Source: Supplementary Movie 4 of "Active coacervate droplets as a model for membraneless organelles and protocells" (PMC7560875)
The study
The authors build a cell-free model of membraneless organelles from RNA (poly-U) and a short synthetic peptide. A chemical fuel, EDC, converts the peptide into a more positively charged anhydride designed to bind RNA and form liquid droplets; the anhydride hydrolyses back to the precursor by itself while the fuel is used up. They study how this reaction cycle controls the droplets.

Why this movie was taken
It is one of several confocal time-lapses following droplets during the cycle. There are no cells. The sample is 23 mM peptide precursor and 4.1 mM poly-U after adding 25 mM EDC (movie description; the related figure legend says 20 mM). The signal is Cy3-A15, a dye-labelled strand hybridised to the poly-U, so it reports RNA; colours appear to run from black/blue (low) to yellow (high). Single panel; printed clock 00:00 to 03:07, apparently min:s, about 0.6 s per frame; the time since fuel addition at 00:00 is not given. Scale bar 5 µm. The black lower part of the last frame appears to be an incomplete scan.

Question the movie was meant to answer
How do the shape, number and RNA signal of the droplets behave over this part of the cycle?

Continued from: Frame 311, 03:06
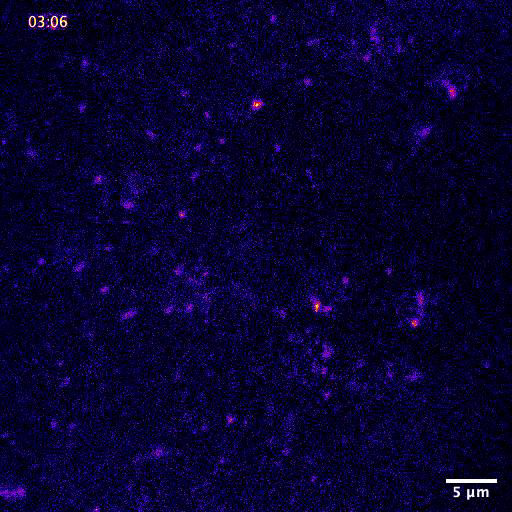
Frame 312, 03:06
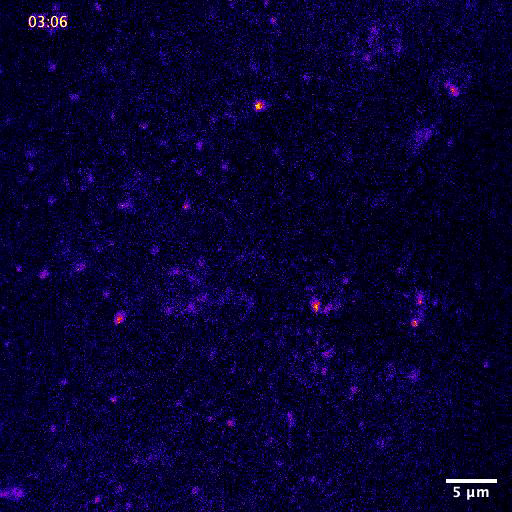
The remaining condensed RNA shows no net change over this single frame step, about 0.6 s, so the last stage of dissolution is slower than the movement of the pieces. The fixed remnants, including the two-part body at far right and the thin speckled patch above it, keep their places and Cy3-A15-bright cores, and the upper-central speck moves only within its usual jitter of about 0.3 µm. This continues to favour surface attachment, looser for the speck, although the movie cannot show why these cores still hold RNA.

Mobile specks rearrange by about 1 µm, a distance that Brownian motion could give micrometre-sized bodies in water within this time. On the left, an elongated RNA body is replaced by a compact, brighter one about 1 µm away. If it is the same body, tumbling or a change in focus fits better than renewed condensation, because no surrounding RNA visibly gathers into it. Nothing grows or rounds into a large droplet, as expected if anhydride is nearly spent.

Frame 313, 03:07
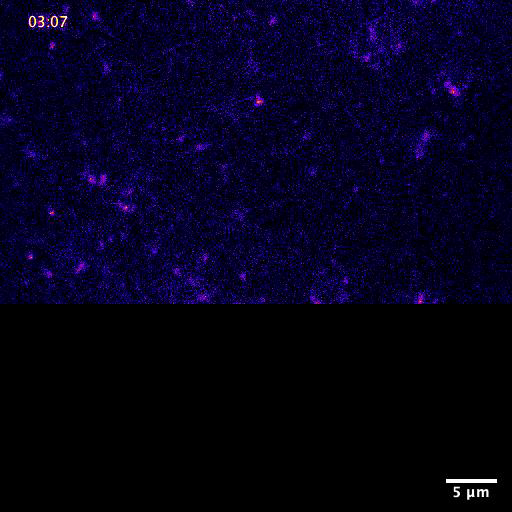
The remaining condensed RNA shows no clear further loss in this last step of about 0.6 s. Only the upper part of the field was scanned, so the missing signal below is not dissolution. The two-part body at far right and the speckled patch above it stay in place, while small mobile RNA bodies on the left rearrange, probably by Brownian motion and movement in depth.

The upper-central speck dims by about half and shifts by about 0.5 µm, comparable with its earlier wandering, so it is probably tethered loosely; one frame cannot separate RNA loss from a change in focus. The diffuse body below the far-right one lengthens into two faint parts without rounding up, consistent with little remaining cohesion.

Over the movie, RNA-rich droplets became irregular, broke into many small pieces and then mostly dispersed, probably as anhydride hydrolysed. Complete dissolution is not shown, since some Cy3-A15-bright bodies persist.

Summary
Poly-U and a cationic peptide form RNA-rich droplets while EDC keeps converting peptide into anhydride, which binds RNA more strongly; hydrolysis continually reverses this. At 00:00 there is enough anhydride to hold Cy3-A15-labelled RNA in mostly round droplets about 2–4 µm across. They drift, change focus and touch for seconds, but no fusion can be shown: the left-hand pair (00:00–00:15) and the lower-centre pair (00:59–01:10) each looked briefly like one body, then showed two droplets again. From about 00:45 some droplets become notched and lobed, and by 01:09–01:15 larger ones do too. The first breakup that can be followed is at upper right, where a droplet becomes two-lobed at 01:07, releases a lobe by 01:20 and falls into specks. Other bodies turn patchy and open dim gaps; by 01:55 one has become an unrounded string of clumps about 8 µm long. These scatter by 02:27, leaving specks and haze at 03:07. The likely cause is that hydrolysis outpaces activation, so RNA–peptide contacts and surface tension fail, but anhydride was not measured here.

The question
The movie answers this largely. Shape goes from round (00:00, 00:31) through lobed or crescent forms (00:58) to strings and fragments (01:55). In the focal plane, bodies at least 1.8 µm wide number about 15 until 01:15, 11 by 01:30, 7 by 01:55 and almost none after 02:40. Smaller ones rise from about 5–10 to about 30 by 02:10 and stay near that number as they dim. Condensed RNA signal falls to about a tenth of its start, although a focal shift near 00:30 lowers it too. Meanwhile the signal between bodies climbs from about 00:50, fastest after 01:55, to about three times its start and levels off by about 02:45, consistent with RNA release; part of this is a sudden step at 02:29 that may be instrumental. So droplets fragment before most RNA disperses. Full dissolution, the time since fuel addition and the chemical cause are not shown. The companion complete-cycle movie marks vacuoles at about 13 min and still has round, hollow droplets at 16 min. In other work at this composition, droplets formed vacuoles at around 10 min, then decayed and divided into smaller ones (PMC9400878).

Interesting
First, droplets touch for seconds without proven fusion (00:00–01:15), whereas the complete-cycle movie marks a fusion at about 3 min. Surface charge, a solvent film or high viscosity could delay merging, or partners may lie at different depths. The probe itself is worth testing, because A-rich DNA that pairs with poly-U makes related droplets fuse less readily (PMC13031873). Confidence is low to moderate; fast z-stacks, varied salt and varied Cy3-A15 would test it.

Second, dissolving droplets open dim gaps and form flexible strings that do not round up (01:15–02:27). The condensate may lose surface tension or become gel-like before its RNA leaves, or droplets may be unravelling clusters. In related peptide–poly-U droplets, longer-lived fragments were attributed to solid speckles of long poly-U (PMC13485242). I am confident of the shapes, less of the mechanism. Poly-U of uniform length, and FRAP through the cycle with timed anhydride measurements, could separate these.

Third, some RNA-bright cores and grainy patches stay fixed until the end (02:19–03:07), one patch at the site where a diffuse droplet sat from 00:00. Glass contact or residual peptide binding may slow release. Confidence is moderate for attachment, low for its effect on release. Passivated glass, imaging at different heights, longer recording and a second fuel dose would show whether they seed new droplets.

